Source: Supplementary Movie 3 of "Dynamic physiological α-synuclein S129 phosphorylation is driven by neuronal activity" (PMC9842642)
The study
The authors ask whether phosphorylation of the neuronal protein α-synuclein at serine 129 has a role in normal neurons, using cultured rat neurons, drugs that change neuronal firing, and mice.

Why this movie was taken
It is part of checking what picrotoxin (PTX), a blocker of GABA-A receptors, does to activity in the cultures used for the study. Primary rat cortical neurons, from E18 embryos, were infected at day 5 in culture with an AAV carrying the red calcium sensor jRGECO1a (brighter when calcium rises) and imaged at day 18 after 2 h with 20 µM PTX. A separate movie shows the DMSO control. Single panel, widefield fluorescence, 37 °C, one image every 250 ms for 2 min; the clock in the frame runs from 0 to 120 sec. Scale bar 100 µm. The frames carry no treatment label; the treatment is taken from the movie number.

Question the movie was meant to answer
How does calcium in the individual neurons change over time under PTX, and how do the timings of any changes compare between cells?

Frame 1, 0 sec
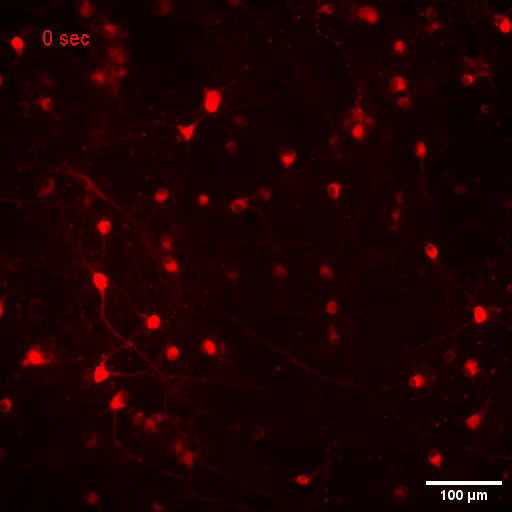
These are rat cortical neurons that have had 18 days to wire themselves into a network. Such cultures are typically a majority of glutamatergic cells exciting one another recurrently, plus a minority of GABAergic interneurons whose GABA-A chloride channels restrain that excitation. Picrotoxin blocks those channels, so after 2 h the network should have lost most of its fast inhibition, and excitation in a few cells could spread through many. When a neuron fires, calcium enters through voltage-gated channels and NMDA receptors, and jRGECO1a brightens; pumps and exchangers then clear the calcium. The sensor therefore reports bursts of firing better than single spikes, and the test is whether cells rise independently or together.

Several dozen sensor-expressing somata are scattered across the field, a few with dendrites traceable for 100 µm or more. Many somata show a bright cytoplasmic rim around a dimmer nucleus, as expected if the sensor is largely kept out of the nucleus. Brightness differs greatly between cells, but one frame cannot separate calcium from viral expression level or focus. Most somata are modest in signal and most neurites faint, so the network is probably between bursts; only change over time can confirm that.

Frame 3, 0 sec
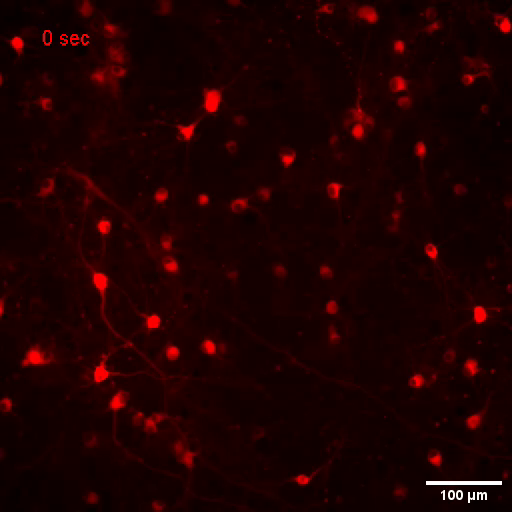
The network may be starting to fire together. Within about half a second, small calcium rises appear in several well-separated neurons, while most somata stay near their starting level. A dendrite running down from a neuron near the top edge becomes traceable, as do processes below a mid-field soma and beside a neuron near the bottom edge. A few dim somata, including a ring-shaped one on the right, also stand out more. These changes come in the last 250 ms step; the step before it shows almost none.

Thin neurites have little volume per membrane area, so calcium entering with spikes or synaptic input can raise jRGECO1a there before the soma brightens much. Near-simultaneous onset in distant cells would fit recurrent excitation spreading without GABA-A inhibition. The rises are slight, though, and video compression could sharpen faint processes, so a continued climb is needed to call this a burst.

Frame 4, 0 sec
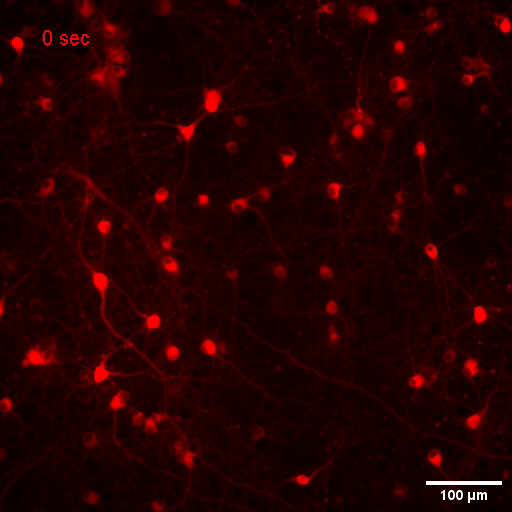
The neurons now fire a shared burst: in this one 250 ms step calcium rises across the whole field, and the climb the last note asked for is present. jRGECO1a brightens in the triangular neuron's processes, in dendrites of mid-field, lower-left and right-hand cells, and in the mesh between them. Most somata rise too, by about 20% at the middle of the range, including the ring-shaped mid-field cell and the upper-left cluster. The brightest pair is close to display saturation, which could hide a rise there.

Spikes and synaptic input probably open voltage-gated channels and NMDA receptors along dendrites and somata together. With GABA-A inhibition blocked, recurrent excitation could recruit cells hundreds of micrometres apart within one frame. The recruitment is not perfectly simultaneous: the bottom-edge neuron and a few others had already begun one frame earlier, while the heart-shaped soma to the right of the triangular neuron has barely started. Encoding sharpens some outlines in these first frames, but it would not lift somata by a fifth; a decay should follow if this is calcium.

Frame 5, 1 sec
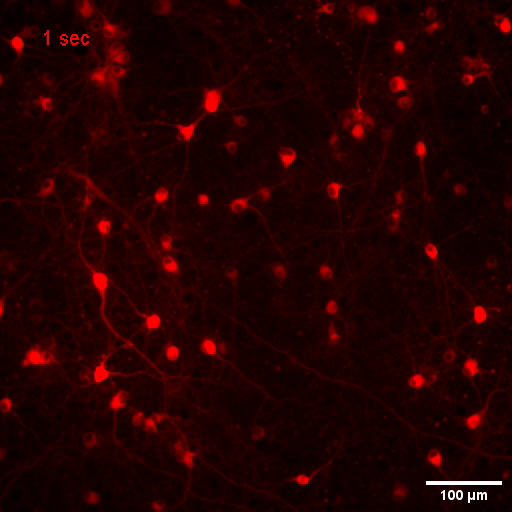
The burst reaches its peak. Total jRGECO1a signal is level with the last frame, because cells are now at different points of the same event: the upper-left cluster, the ring-shaped mid-field soma and right-hand somata climb a little further, while some cells that rose first, such as the lower-left neuron with the long descending process, already slip back. The heart-shaped soma to the right of the triangular neuron makes its main rise only now, about 250 ms after most of its neighbours.

A plateau this short suggests that firing stopped within a few hundred milliseconds of starting. Synaptic depression and spike-activated potassium currents can end a burst that fast without any help from inhibition, and both are candidates here; the movie reports only the calcium.

The spread in peak times means the neurons are recruited in a sequence rather than lit all at once, as excitation passing from cell to cell would give and a brightening of the whole image would not.

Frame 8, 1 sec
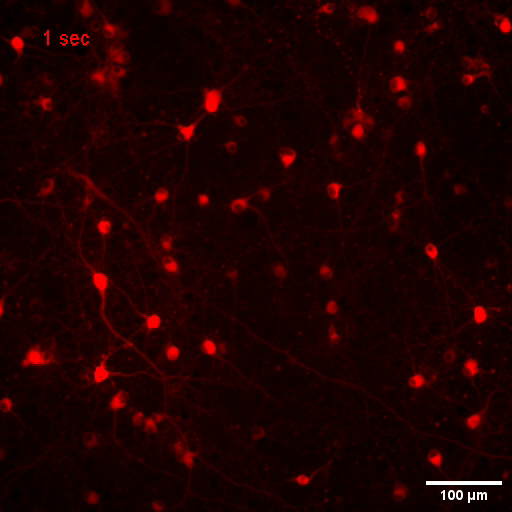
The neurons are clearing calcium after the shared burst. Over about 750 ms jRGECO1a falls step by step in every cell that had risen, by about 12% in a typical soma and 15% over the whole field, so roughly three quarters of the rise has already gone. The neurite mesh dims, the long process descending from the triangular neuron becomes harder to follow, and the upper-left cluster and ring-shaped somata fall with them. The brightest pair stays level, perhaps because it is near display saturation.

Pumps and exchangers remove the calcium, and the sensor's own unbinding adds to the delay: in mouse cortex, jRGECO1a signal halves about 0.4 s after activity ends (PMC4846379). A fall at this pace therefore fits firing that stopped soon after it began, in many cells within a fraction of a second. No soma keeps rising or restarts, so no cell has continued firing strongly on its own.

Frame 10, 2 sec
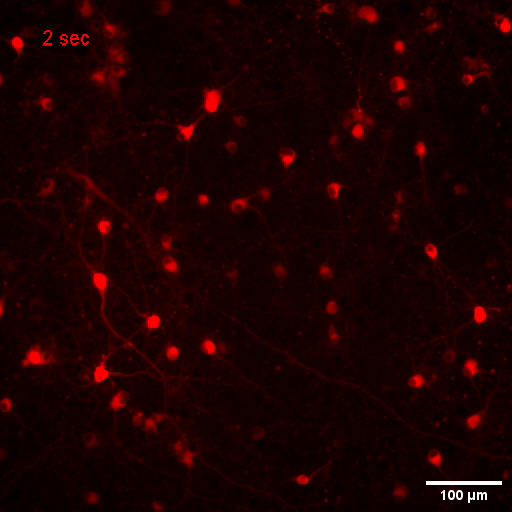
The neurons are still settling toward resting calcium, and none starts a new burst. Over about half a second jRGECO1a falls a further 8% in a typical soma, and also in the dendrite leaving the ring-shaped mid-field soma, the process below the triangular neuron and the mesh between cells. The rate is slowing: the field is now almost back to the level from which the burst rose, as expected when extrusion and sensor unbinding follow a brief load of calcium.

No soma rises against this decline, so there is no sign of independent firing strong enough for the sensor to report. That suits a network waiting between collective events. Synaptic depression and potassium currents left by the burst are the likely reasons why recurrent excitation does not restart at once. Two seconds is too short to show that picrotoxin has made the network behave this way.

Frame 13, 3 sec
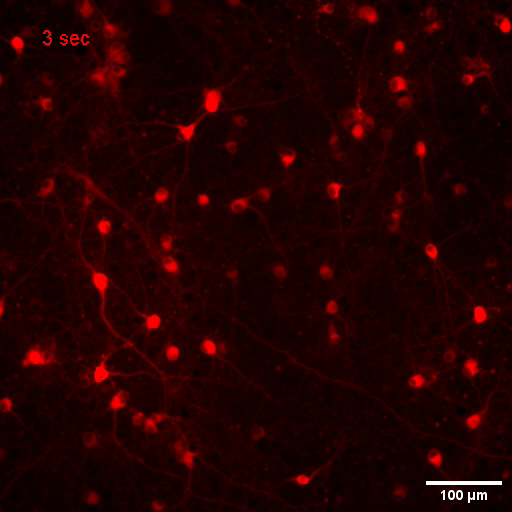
The neurons enter a second shared burst, a little over two seconds after the first. In the last half second jRGECO1a brightens in the triangular neuron's leftward and descending processes, thin branches of mid-field cells and the mesh around the lower-left neurons. Nearly all responsive somata rise as well, by 17% in a typical cell over the interval, with the upper-left cluster and the ring-shaped somata clearly among them.

The start is ordered. The lower-left neuron with the long descending process brightens, soma and process together, about one frame before the wider field; the bottom-edge neuron and a few scattered cells join early too. The heart-shaped soma to the right of the triangular neuron has not yet risen. The early cells may belong to a group that reaches firing threshold first, although an unlabelled neuron could lead them all.

The repeat supports recurrent glutamatergic excitation that reignites once synapses have recovered from depression, with picrotoxin having removed the GABA-A restraint.

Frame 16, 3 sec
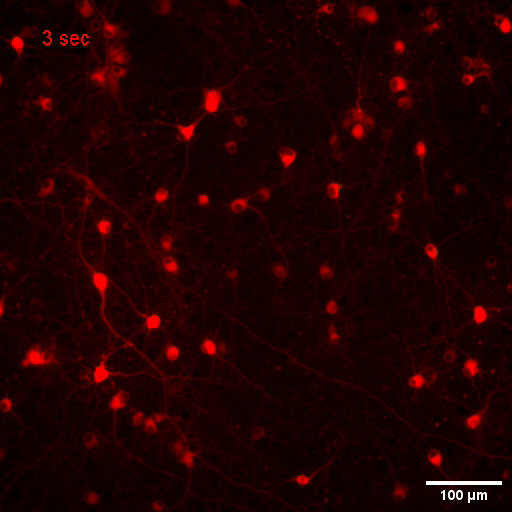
The second burst peaks and the neurons begin to clear its calcium. jRGECO1a is highest about 250 ms into the interval, then falls: a typical soma loses about 8% in the last half second, together with the triangular neuron's processes, the mesh around them and the upper-left cluster. The somata are still well above the level from which they rose, so the burst did load cell bodies and not only dendrites.

Cells again differ in timing. The heart-shaped soma to the right of the triangular neuron makes its main rise only after most cells have risen and peaks a frame after the field, while the lower-left neuron that started early is already falling. The same cells lagged and led in the first burst, which suggests that excitation takes a similar route each time.

Firing has probably ended through synaptic depression and potassium currents, since fast inhibition should be blocked. What the frames report is the calcium that remains.

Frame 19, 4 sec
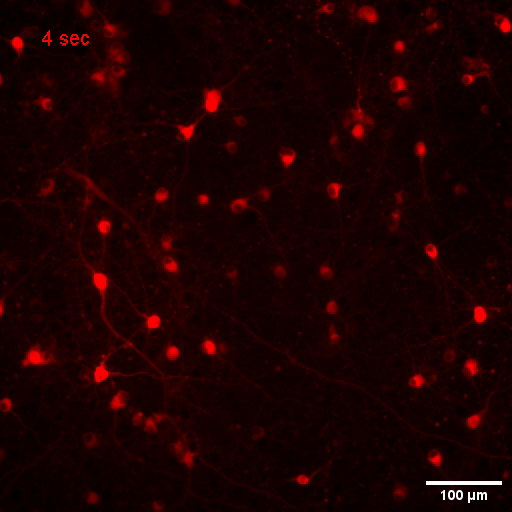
The neurons clear the rest of the second burst's calcium and stay between bursts. Over about 750 ms every responsive soma loses jRGECO1a signal, by about 13% in a typical cell. The triangular neuron's descending process, the dendrite of the ring-shaped mid-field soma and the mesh between cells fade with them. No neuron rises against this trend.

The fall takes the field nearly to the low level seen just before the second burst, so each burst's calcium is removed before another begins. With fast inhibition presumably blocked, the silence is probably imposed by the previous burst: depleted glutamate vesicles and lingering potassium currents keep recurrent excitation below the point of reignition. Work on cortical cultures with GABA-A receptors blocked argues that synaptic depression is what quenches each network event (PMC3795681). The brightest pair hardly changes; its lower soma is saturated on the display, so it cannot be judged.

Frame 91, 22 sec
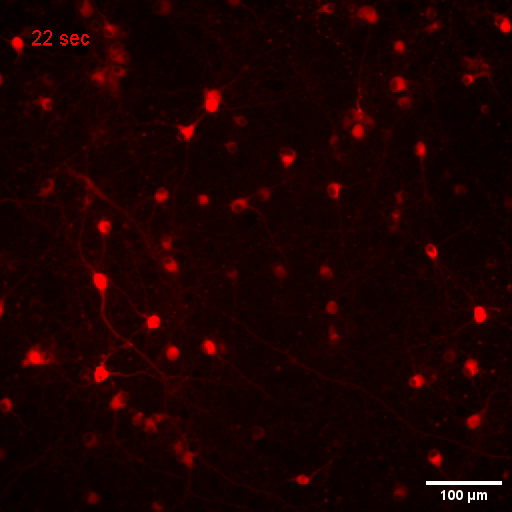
The neurons fire one shared burst after another. Eight more pass between 4 and 22 sec, about 2.3 s apart. In the last, near clock 21 sec, jRGECO1a rises within half a second in the neurite mesh, the triangular neuron's processes, the upper-left cluster and most other somata, then falls over about 750 ms. Fast calcium entry followed by slower extrusion and sensor unbinding gives this asymmetry.

The lower-left neuron with the long descending process brightens about 250 ms before the field in most of these bursts, and the heart-shaped soma right of the triangular neuron lags. A fixed order fits recurrent glutamatergic excitation spreading through the same connections each time, with GABA-A inhibition blocked.

A few bright structures stay flat, among them a large soma at the top edge, a compact soma above the brightest lower-left neuron and the thick process at the left. A flicker of the illumination would have moved them too. Between bursts the signal returns to a low level that has slipped about 7%, probably through bleaching, so calcium does not visibly build up.

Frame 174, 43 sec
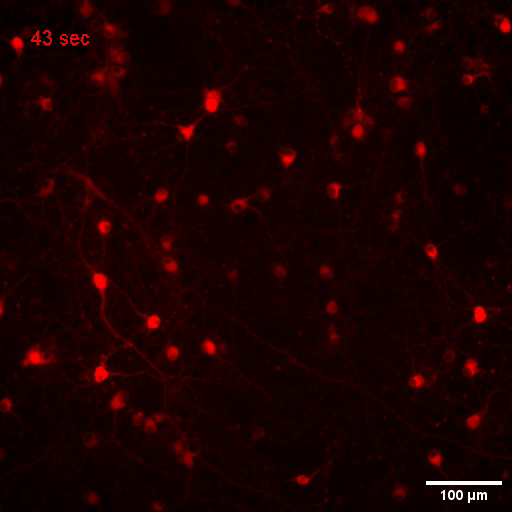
The neurons keep the same rhythm: nine more bursts pass in about 21 seconds. Near clock 42 sec jRGECO1a reaches a trough, then rises within half a second in the neurite mesh, the triangular neuron's processes, the upper-left cluster and the ring-shaped somata. The slower fall that follows is still under way at 43 sec. The lower-left neuron with the long descending process again brightens about one frame ahead of the field. The brightest soma of the upper-left pair remains too saturated to judge.

The size of the response in individual cells is keeping up, so transmitter supply and ion gradients apparently recover between bursts. The low level between bursts has slipped by about 6%. Structures that do not pulse fade as well, so bleaching is the likeliest cause rather than falling calcium.

Recovery from synaptic depression and waning potassium currents probably set when recurrent excitation, freed from GABA-A restraint, can reignite. Linking the pattern to picrotoxin needs the DMSO control.

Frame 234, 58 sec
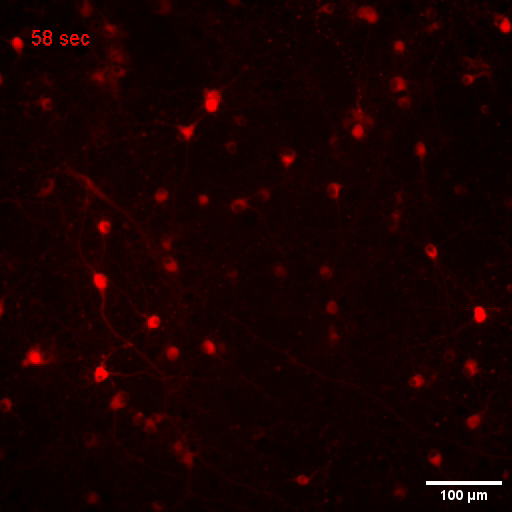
The neurons go through six more shared bursts and end this interval at the trough after the last, so the fainter dendrites at 58 sec mainly reflect the phase of the cycle. From a low at about 56 sec, jRGECO1a rises over about half a second in the triangular neuron's processes, the mid-field ring-shaped soma and its dendrite, the upper-left cluster and the mesh between cells, then declines for about 1.5 seconds. The lower-left neuron with the long descending process starts one frame before the field, and the heart-shaped soma right of the triangular neuron reaches its peak one frame after it.

Rapid calcium entry during a collective discharge, then slower extrusion and sensor unbinding, would produce this asymmetry. The thick process at the left hardly pulses while thin dendrites come and go and moderate somata dim, so calcium fits better than uniform illumination drift. Recurrent glutamatergic excitation without GABA-A restraint probably drives the synchrony, with a cycle of about 2.3 seconds.

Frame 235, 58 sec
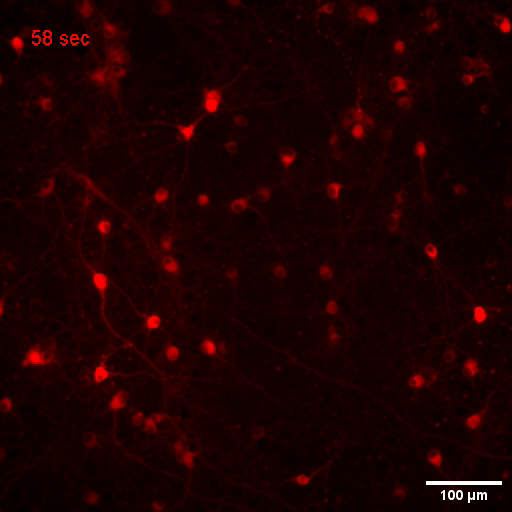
The neurons discharge together again, and calcium rises much faster than it fell. In this one 250 ms step jRGECO1a brightens in the triangular neuron's leftward and descending processes, a thin process running right from the bright pair, and the upper-left cluster. Dendrites of neurons near the right and lower edges, hundreds of micrometres away, brighten too. Every responsive soma rises, by about 25% in a typical cell. The early lower-left neuron makes most of its rise in this same step, so this time one frame hardly separates it from the rest; the heart-shaped soma is still only beginning.

This comes about 2.3 seconds after the last rise. Recurrent glutamatergic excitation probably reignited once synapses had recovered and potassium currents had waned, with picrotoxin removing the GABA-A brake.

A few bright, unsaturated somata stay flat, so saturation does not explain every one. Those cells may be silent, unhealthy, or so loaded with calcium that the sensor is already full; the movie cannot tell which.

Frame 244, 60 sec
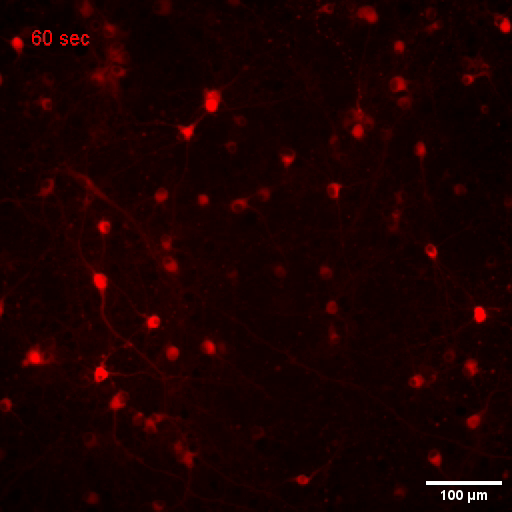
The neurons finish one shared decline and begin the next burst. After a peak at 58 sec, jRGECO1a fades step by step for about 1.5 seconds in the triangular neuron's leftward and descending processes, the thin branches beneath it, the long neurite crossing toward the lower right and the responsive somata. In the last 250 ms the whole field turns up again, still short of where it started.

The lower-left neuron with the long descending process turns first: it is clearly brighter one frame before the field moves. The upper-left cluster and the triangular neuron follow with the field, and the heart-shaped soma is still falling when they rise. A cell that always starts early may be more excitable or sit where recurrent input converges, though it could equally be following an unlabelled neighbour.

Rises now begin near 56, 58 and 60 sec. Strong excitability makes network events short-spaced and regular in a model of disinhibited cortical culture (PMC3795681), so this regularity is compatible with bursting.

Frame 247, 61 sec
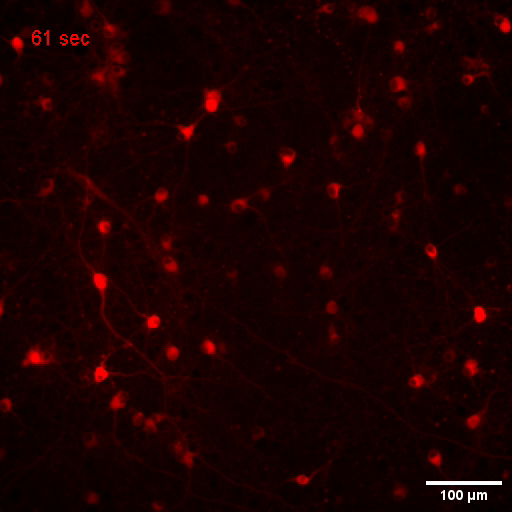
The neurons complete the burst that began at 60 sec and start to clear it. jRGECO1a climbs for one more frame, by about 14% in a typical soma, then falls about 6% by the end of the interval. The dendrite curving down from the ring-shaped mid-field soma, the thin branches below its neighbour, the triangular neuron's processes and the long neurite toward the lower right follow the same course. The compact somata around the ring-shaped cell rise and fall too. Because the interval starts on the way up and ends on the way down, its first and last frames look alike in many cells.

The heart-shaped soma right of the triangular neuron is later, peaking about 250 ms after the field.

Brief recurrent excitation without GABA-A restraint probably loads dendrites and somata together, through NMDA receptors and voltage-gated channels. How many spikes each cell fires cannot be read from calcium sampled four times a second.

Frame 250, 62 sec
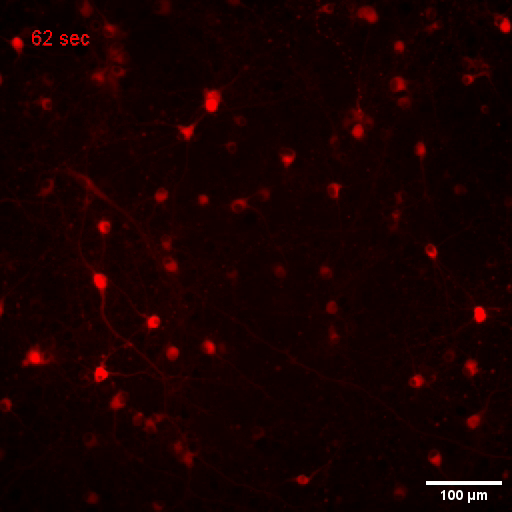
The neurons are in the falling phase after the burst that peaked near 61 sec, and none starts a new one. Over about 750 ms every responsive soma loses jRGECO1a signal, by about 14% in a typical cell. The triangular neuron's leftward and descending processes, the curved dendrite of the ring-shaped mid-field soma and the long neurite toward the lower right fade with them, and the brightest pair holds.

Pumps and exchangers are probably returning the cells to rest while the sensor slowly unbinds, and synaptic depression and potassium currents may be holding off the next discharge.

The decline is shared, but the thick process at the left takes little part, which a dimming of the light would not spare. The shared timing therefore reports the neurons. Whether picrotoxin causes it needs the DMSO control.

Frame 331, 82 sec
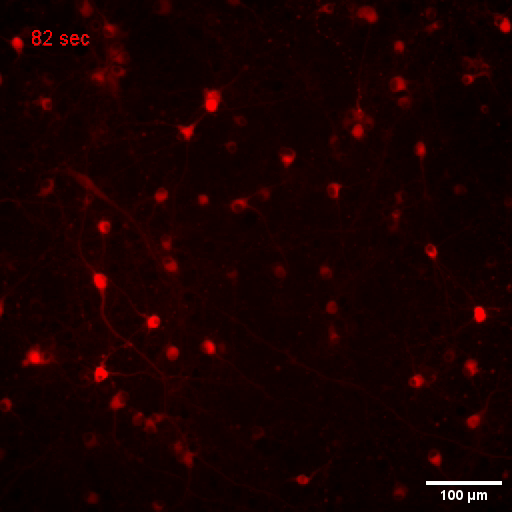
The neurons fire nine more shared bursts in 20 seconds, still about 2.3 seconds apart. jRGECO1a fades to a trough in clock second 81, then rises within about 500 ms and is falling again by the end of second 82. The lower-left neurons' processes, the neurite mesh and most unsaturated somata, including the ring-shaped pair above them, brighten together. The lower-left neuron with the long descending process again moves about one frame ahead of the field, before its neighbours, and the heart-shaped soma peaks after it.

Recurrent excitation without GABA-A restraint probably ignites each burst; synaptic depression and potassium currents probably end it and set the pause. Responses in single cells have not shrunk, so the pause is apparently long enough for recovery. The low level between bursts is about 3% lower than 20 seconds ago, most likely bleaching, and no lasting calcium load builds up in the pulsing cells. The mid-field dendrite looks clearer than at 62 sec mainly because of cycle phase. Attributing the synchrony to picrotoxin still needs the control.

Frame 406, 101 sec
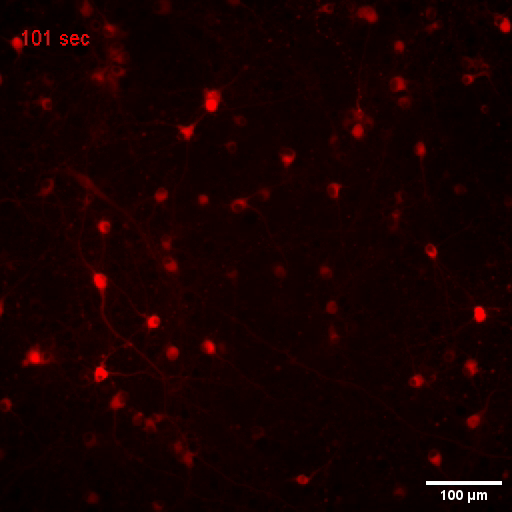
The neurons are still bursting together at 101 sec: eight more bursts in about 19 seconds have not visibly worn the network down. jRGECO1a sinks to a trough late in clock second 99, climbs during second 100, then slips back more slowly. The lower-left neurons' processes, the ring-shaped pair above them, the triangular neuron's dendrites and distant right-hand cells all take part. The lower-left neuron with the long descending process is already bright at the end of second 99, before the field turns up, and the heart-shaped soma comes last.

Recurrent glutamatergic excitation without GABA-A restraint probably still ignites each event, so transmitter supply and recovery from synaptic depression appear to keep up. Keeping the same early and late cells after so many events suggests fixed wiring or excitability rather than chance.

The slightly fainter processes than at 82 sec fit mild bleaching and a later phase of decay. Most unsaturated somata still brighten by roughly a third above local background; only a few, together with the saturated pair, stay flat.

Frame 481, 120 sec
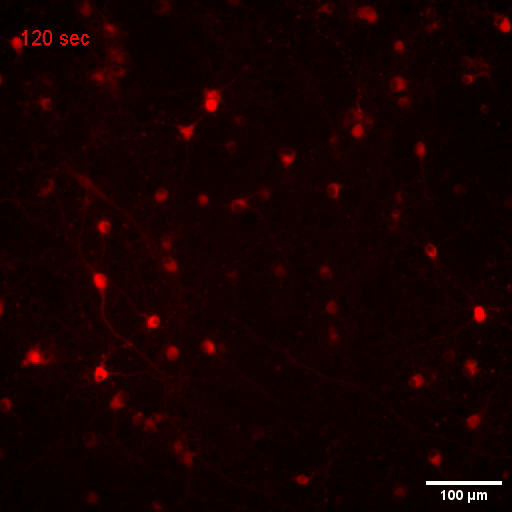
The neurons end the recording as they began it, bursting together, so two minutes of this rhythm have not exhausted the network. Eight more bursts pass after 101 sec. In the last, jRGECO1a reaches a trough in clock second 118, jumps within about 500 ms to a peak at 119 sec, then declines over roughly a second to 120 sec. The lower-left neurons' processes, the ring-shaped pair above them, the triangular neuron's dendrites and more distant cells brighten together. The lower-left neuron with the long descending process rises first, while the rest are still at the trough, and the heart-shaped soma peaks last.

Recurrent glutamatergic excitation without GABA-A restraint probably ignites each event, and synaptic depression and potassium currents probably set the roughly two-second pause. The rise in a typical soma, relative to its own low level, is as large as at the start. The fainter dendrites reflect late decay plus bleaching.

The movie therefore supports shared, rhythmic firing with a repeated order of recruitment; crediting picrotoxin requires the DMSO movie.

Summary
These cultured cortical neurons excite one another through glutamatergic synapses, and picrotoxin should have removed their fast GABA-A inhibition. Calcium rises and falls together across the field 52 times in two minutes, about every 2.3 s. Each jRGECO1a rise takes about 0.3 to 0.5 s; the fall, about 1.5 s. About nine in ten unsaturated structures picked out as somata take part, brightening by roughly a third above local background, and thin neurites respond about as strongly. Recurrent excitation probably ignites each burst; synaptic depression and potassium currents probably end it.

Signal between bursts declines by about a quarter by 120 sec. Flat structures fade too and responses relative to each cell's low level keep their size, so bleaching is the likeliest cause.

Calcium is a better explanation than illumination or encoding: a few bright, unsaturated structures stay flat during every burst, and cells rise at different, repeatable times.

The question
The movie answers this well. Most neurons follow the same cycle (median correlation between cell pairs 0.86), with few or no skipped bursts. They are not exactly simultaneous: half-rise times spread over about 200 ms. The lower-left neuron with the long descending process brightens one or two frames before the field in 44 of 51 bursts. The heart-shaped soma right of the triangular neuron, about 390 µm from it, follows the field by a frame or more in 46.

The DMSO movie differs. Its cells fire mostly on their own schedules (median correlation 0.07), and its field-wide events are partial, weaker and irregular, about 5 s apart. This supports picrotoxin turning loosely coupled activity into network-wide bursting, though it compares one field of each.

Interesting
First, the rhythm is remarkably steady: burst intervals vary by only about 1.5%. Cortical cultures with GABA-A receptors blocked are reported to fire in series about 1 s apart, broken by long silences, and a model of them becomes nearly periodic when excitability is strong (PMC3795681). No long silence occurs here. A fixed recovery process, such as vesicle replenishment or a potassium current, could set the interval. I am confident of the regularity, less of its cause; changing external calcium or blocking potassium currents would test it.

Second, the same neuron leads and the same soma lags from start to end. The early cell may help ignite bursts, or follow an unlabelled neuron. The order is clear, the cause is a guess; silencing that cell, with faster imaging, would test it.

Third, a few bright somata never pulse, including a large one at the top edge, a compact one above the brightest lower-left neuron and the upper soma of the upper-left pair. They may be silent, unhealthy or already full of calcium. The flatness is clear where display saturation is low; patch recording would identify the cause. That pair's upper soma also fades by about 8% between 2 and 22 sec, as the rest of the field does, while saturation hides any change in the lower one.

